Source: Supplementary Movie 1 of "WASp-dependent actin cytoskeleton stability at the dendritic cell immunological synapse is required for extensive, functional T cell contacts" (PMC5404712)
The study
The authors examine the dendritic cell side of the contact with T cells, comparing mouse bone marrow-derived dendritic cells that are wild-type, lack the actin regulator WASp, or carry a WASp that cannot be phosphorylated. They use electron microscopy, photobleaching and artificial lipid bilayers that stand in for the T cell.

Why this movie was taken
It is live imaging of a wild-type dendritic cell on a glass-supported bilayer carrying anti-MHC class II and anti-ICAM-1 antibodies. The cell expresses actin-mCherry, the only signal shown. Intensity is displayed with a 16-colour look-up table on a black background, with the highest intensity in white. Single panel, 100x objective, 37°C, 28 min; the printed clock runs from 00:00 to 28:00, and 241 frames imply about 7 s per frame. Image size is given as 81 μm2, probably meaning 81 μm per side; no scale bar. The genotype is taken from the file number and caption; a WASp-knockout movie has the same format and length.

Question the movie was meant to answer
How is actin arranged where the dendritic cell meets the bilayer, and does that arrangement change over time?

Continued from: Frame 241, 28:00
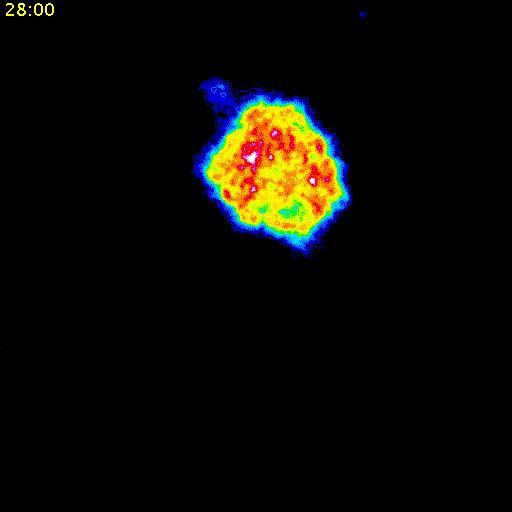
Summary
This dendritic cell meets antibodies against its MHC class II and ICAM-1 instead of a T cell, so the actin changes are its own. It is already spread at 00:00, with a mottled actin network, scattered foci and one actin-poor sector, and its dense actin increases over the first two minutes. Until about 06:00 the strongest foci shift among several sites. An inner site then forms at 06:32, breaks up, returns at 07:56 and at 10:23 within about 1 µm, and remains the core to the end: it forms a dense patch at 17:02, a band at 17:30 and a compact core at 19:22, flickers at 22:24, thins at 27:11, and is back at 28:00. From 10:23 the brightest actin lies within 3 µm of one place in nearly nine frames of ten; the core itself drifts only about 3 µm. A second site near the lateral point refills repeatedly from about 16:13. Repeated nucleation balanced by disassembly, probably through WASp and Arp2/3, would explain sites that outlast their filaments, though flow, membrane folding and focus may contribute. Meanwhile the margins extend and withdraw, with a notch at 07:56, a flap at 13:39 and a rounder contact at 19:22 and 28:00, while the cell stays in place.

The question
The movie answers this partly. Actin at this contact is multifocal, with a recurring off-centre core, satellite foci and no lasting peripheral ring; multifocal actin is also reported on the dendritic cell side of real T-cell contacts (PMC8366227). The arrangement changes in detail while its zones persist: about 3 min apart, the broad pattern still correlates at about 0.85, while the fine pattern has lost half of its 7 s correlation. In the companion cell on poly-L-lysine the broad pattern is lost within 3 min. The companion cell that the captions suggest is the WASp knockout instead keeps a broad crescent near one margin, at least as persistent, so persistence alone need not require WASp. These are single cells with different optics or display. Early contact formation is missing. Core and surrounding actin often brighten or dim together between frames, so 7 s changes are partly focus or illumination, and cell thickness and monomeric actin limit what intensity says about filaments. The movies cannot show that the antibodies or WASp cause this pattern.

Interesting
First, the core and lateral sites lose and regain actin at nearly the same places. Something longer-lived, such as clustered receptors or adhesions, may mark them; in dendritic cell podosomes, integrin arrays outlast actin cores of about 3 min and some sites host new cores (PMC4179490). I am fairly confident of the recurrence, not of the cause. Imaging actin with labelled MHC class II, ICAM-1, vinculin or Arp2/3 would test it.

Second, dense edge actin does not predict margin advance. The lateral tip gains actin at 06:53 yet then withdraws, and over the whole movie newly advanced edges tend to be dimmer and retracted ones denser. Dense edge actin may reflect retraction or folding, and dim edges thin membrane. Confidence is moderate; a membrane marker with TIRF, plus Arp2/3 or myosin inhibition, would separate these.

Third, a dim outlying patch stays almost in place from 00:00 to 28:00, at times joined to the cell by a thin thread and, around 26:22, by a dim sheet, while the nearby margin moves. It may be an anchored membrane remnant, perhaps held at a bilayer defect. The position is clear, the identity a guess. Membrane, integrin and bilayer labels would help.

